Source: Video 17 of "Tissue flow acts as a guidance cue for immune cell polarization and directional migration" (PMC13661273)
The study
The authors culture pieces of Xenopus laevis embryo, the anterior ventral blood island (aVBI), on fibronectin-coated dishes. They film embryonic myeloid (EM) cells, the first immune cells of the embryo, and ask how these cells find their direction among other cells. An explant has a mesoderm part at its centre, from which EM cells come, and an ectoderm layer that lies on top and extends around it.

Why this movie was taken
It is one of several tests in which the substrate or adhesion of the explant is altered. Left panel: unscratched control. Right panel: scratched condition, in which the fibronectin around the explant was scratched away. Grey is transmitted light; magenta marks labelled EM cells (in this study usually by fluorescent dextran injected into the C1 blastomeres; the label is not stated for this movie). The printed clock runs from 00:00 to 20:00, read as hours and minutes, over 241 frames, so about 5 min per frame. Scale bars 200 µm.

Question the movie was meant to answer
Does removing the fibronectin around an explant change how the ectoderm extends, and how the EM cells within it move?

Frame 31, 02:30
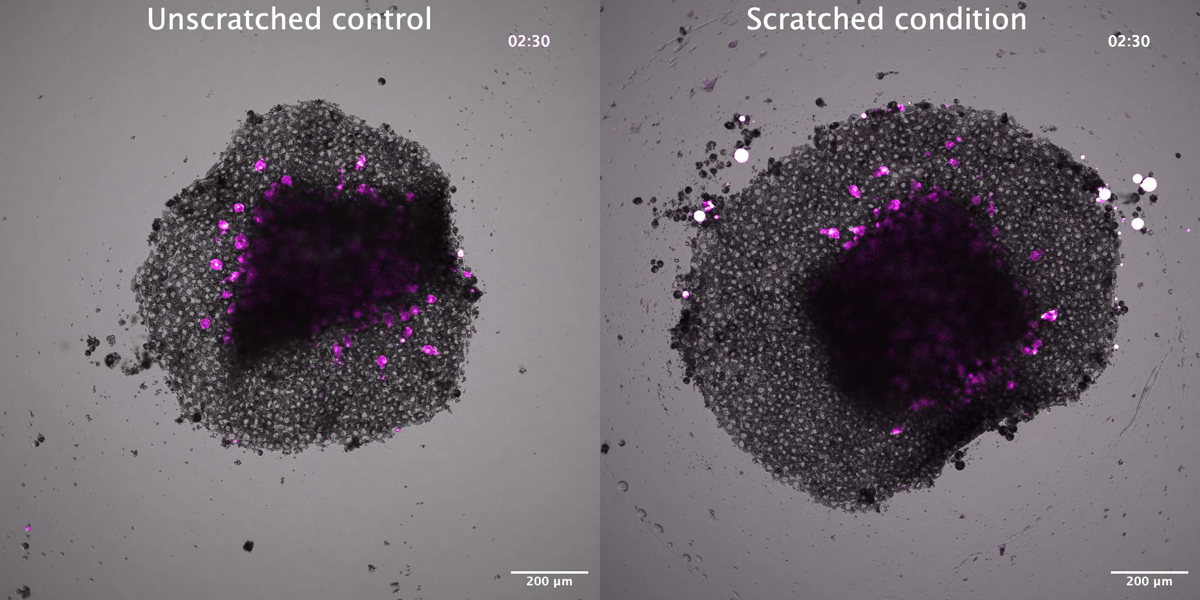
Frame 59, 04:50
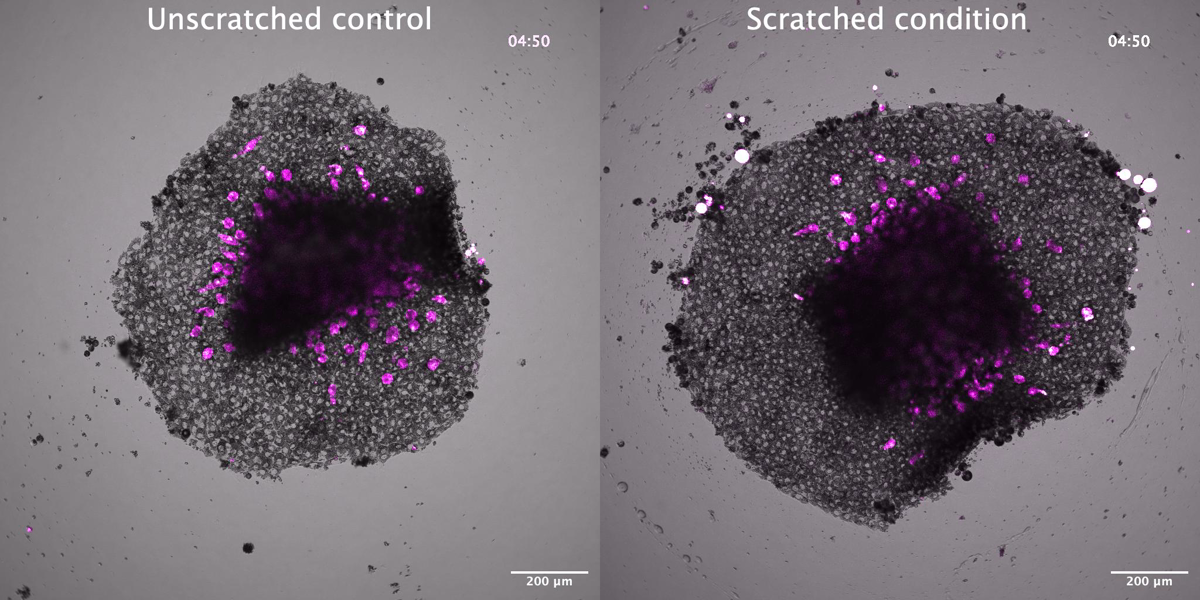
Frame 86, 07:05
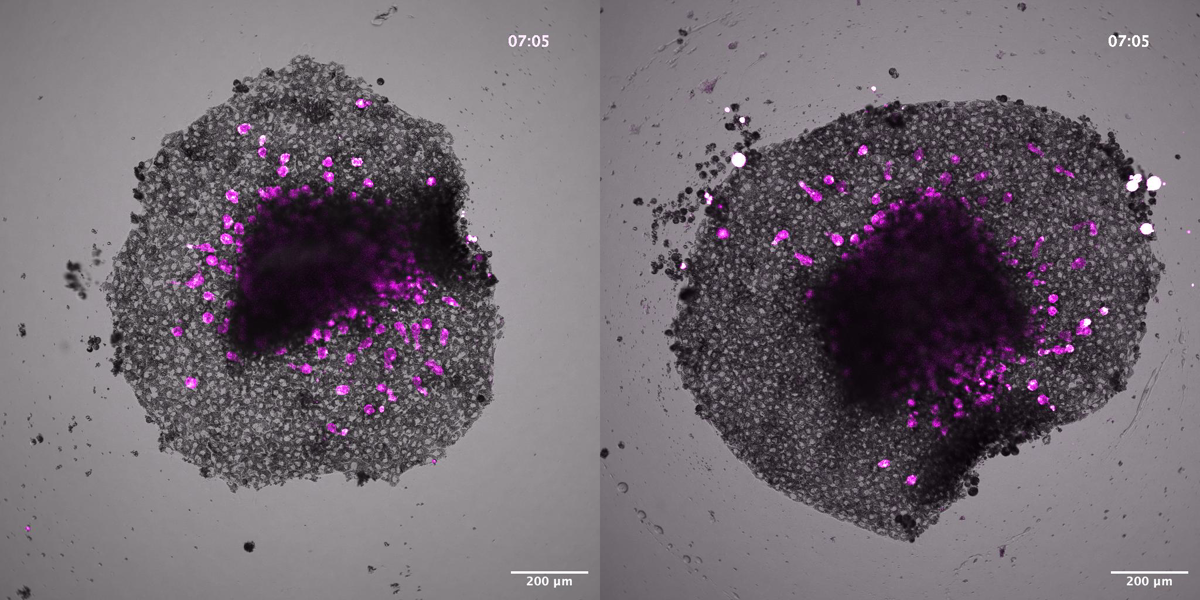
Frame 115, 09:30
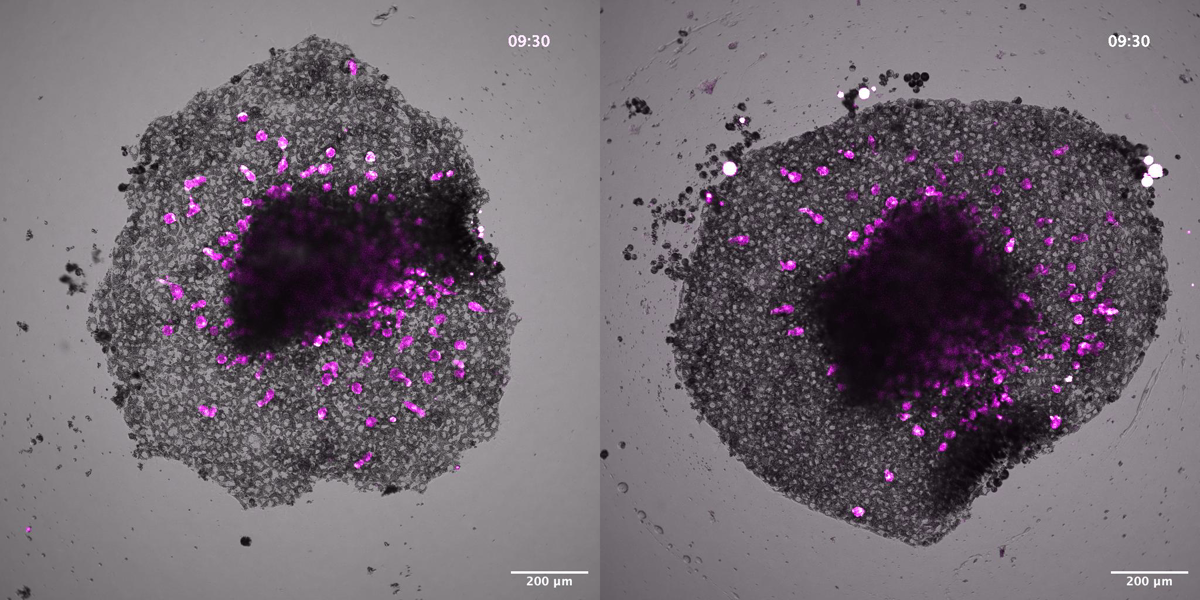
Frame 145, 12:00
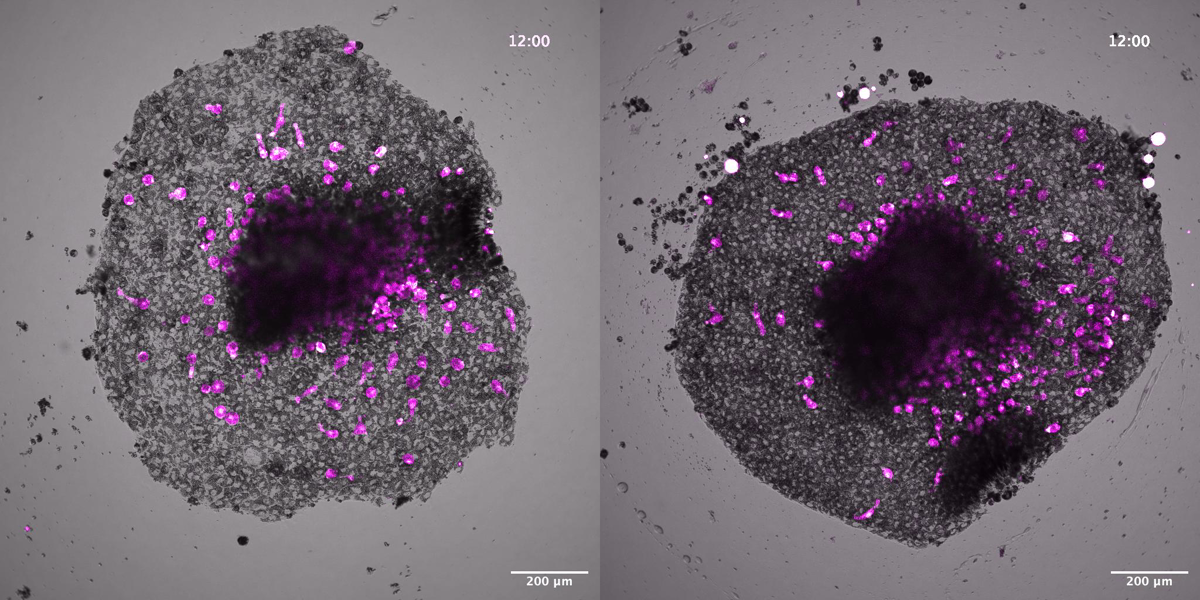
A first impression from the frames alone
EM drift relative to the dish is similar although the two sheets flow at different speeds. The notes' measurements give EM drift of about 12-14 µm/h in both explants between 04:50 and 09:30, while the inner sheet moves at 11-13 µm/h in the control and 7-10 in the scratched explant. The control match was read as carriage. An alternative inference is that EM cells crawl against something fixed, such as the dish or basal matrix, and would move at this rate whatever the ectoderm does. The control agreement would then be a coincidence of speeds and the scratched excess would need no special explanation.

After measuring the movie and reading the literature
Immune cells move with the moving skin sheet
Young frog immune cells drift outward at about the same average rate in the two explants, but not independently of the tissue: in 7 of 8 explants measured, a cell's movement rose and fell with the nearby sheet, on top of strong wandering of its own.

What the EM cells grip in Video 17 cannot be seen, and nobody stalled the sheet, so the mechanism below is inference.

Embryonic myeloid (EM) cells leave a mesoderm core and spread through an ectoderm sheet that is itself moving. The first reader saw similar outward drift in two explants whose sheets move at different speeds, and suggested that EM cells crawl against the dish at a rate of their own.

The observation holds. Between 04:50 and 09:30 EM drift is 14.0 um/h in the control and 13.3 in the scratched explant, while the sheet beneath moves at 10.9 and 6.6. Stage drift is negligible. Intervals are wide and there is one explant per condition.

The interpretation fails. The scratched sheet is nearly still on its left and fast on its right. A dish-set speed would be equal in both places; instead drift climbs from 6 to 19 um/h as the sheet goes from 1.4 to 12.6. In the control, the same bins give only a weak trend with overlapping intervals, although slopes on 30-min sheet velocity are positive in both explants, including the sideways component, which outward spreading cannot mimic. Sheet velocity plus an outward constant predicts held-out tracks better than constant drift.

Within single tracks, with jitter removed and flow read 65 um away, EM velocity follows the sheet with slopes 0.73 and 1.11. Adding Videos 13, 16 and 20, 7 of 8 explants have a slope clearly above zero; the FAK-morphant one touches zero. In Video 20, where the sheet comes from separately tracked ectoderm cells, the relation peaks at zero lag, with slope 0.55-0.58.

Gains range from 0.55 to 1.32. Near one half leaves room for grip on the dish or slippage; above one suggests active following, or flow that is underestimated. Most EM velocity variance is the cells' own wandering. The averages therefore match by coincidence, and the scratched excess still needs an explanation.

The paper reports flat EM speed, no speed correlation, a saturating response and a 5-minute delay, and argues against passive dragging while calling its share open in review. My data do not overturn this: a saturating curve fits as well as a linear gain, and the diluted explant of Video 20 leans slightly towards a delay after common-mode removal. What is added is a gain in velocity units and the failure of the dish-only reading. I saw none of the paper's figures, as none were supplied.

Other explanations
1. First reader: dish-set speed that ignores the sheet. Predicts slope zero; contradicted in 7 of 8 explants. About 4% as the sole account. Partial grip on the dish is not excluded: with a free slope, an outward term of about 5 um/h remains in both explants.
2. Authors' saturating response. Pooled it predicts slightly worse than sheet + outward constant (dR2 0.014 [0.003-0.025]), but it lacks that constant; against a plain linear gain it is no worse (dR2 of linear over saturating -0.002 [-0.005, 0.001]). The fitted half-saturation is at or above 32 um/h, so the data neither need nor exclude saturation. Saturation + constant was not tested. About 20%.
3. Active following within 5 min. Not separable at 5 min per frame; the paper's optogenetic tests show active protrusion, and gains above 1 fit it. About 45%, may coexist with carriage.
4. Stage drift or jitter. Sd 0.3-0.9 um/h at 15 min, subtracted; Video 20 keeps its zero-lag value after common-mode removal, 0.54 and 0.58. Under 3%.
5. EM cells drag nearby ectoderm. Flow was read 40-65 um away; about 5%.

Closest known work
PMC13661273 (source; the only paper opened): EM direction correlates with local ectoderm, with a 5-min delay; no speed correlation; flat, saturating EM velocity. Same: coupling of EM motion to local ectoderm, including Video 20. New here: a gain in velocity units (0.55-1.32 in 8 explants) and the test that dish-set speed fails. The authors' tracks and statistics differ from mine, so disagreement on delay or saturation is not shown.
Abstracts only, not opened: PMC7688310 (lateral line primordium migrates on overlying skin; cells as substrate, no carriage measured in the abstract), PMC8126411 (facial mesenchyme cell velocities, a different question), PMC11348062 (advection-like flow of invading cells themselves).
Six title-and-abstract searches found no split of immune-cell velocity into carriage and crawling in a spreading sheet.

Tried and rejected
First model comparison: several parameters never moved from their start, a numerical fault, probably single precision; redone in closed form. First lag analysis did not remove jitter and sampled flow near the cell: zero-lag 0.65 and 0.86; repeated at zero lag with jitter removed and a distant ring.
Delay of EM behind sheet in Video 20 (sheet 5 min earlier against 5 min later): 0.20 / 0.28 normal, 0.33 / 0.28 diluted; after common-mode removal 0.25 / 0.34 and 0.43 / 0.29. The diluted explant leans towards the authors' delay, the normal one away; CIs overlap and both peak at zero. Panels are in sync to the frame.
Between tracks in Video 20 the gain is 0.50 [0.18-0.84] with an outward term of 7.3 um/h (normal) and 0.89 [0.48-1.29] with 1.2 (diluted). Its drawn track lines may survive filtering, and some tracks sit at the mesoderm rim; either could lower the slope. That the ectoderm panel holds no EM nuclei is inferred.
Plain linear gain over constant dish drift is clear in control and pooled but not in the scratched explant alone (dR2 0.050 [-0.003, 0.101]).
The automatic explant outline is inflated by debris and serves only to exclude a rim. Video 2 shows EM cells at several levels among ectoderm cells, about 40 min, and cannot say what cells grip in Video 17.

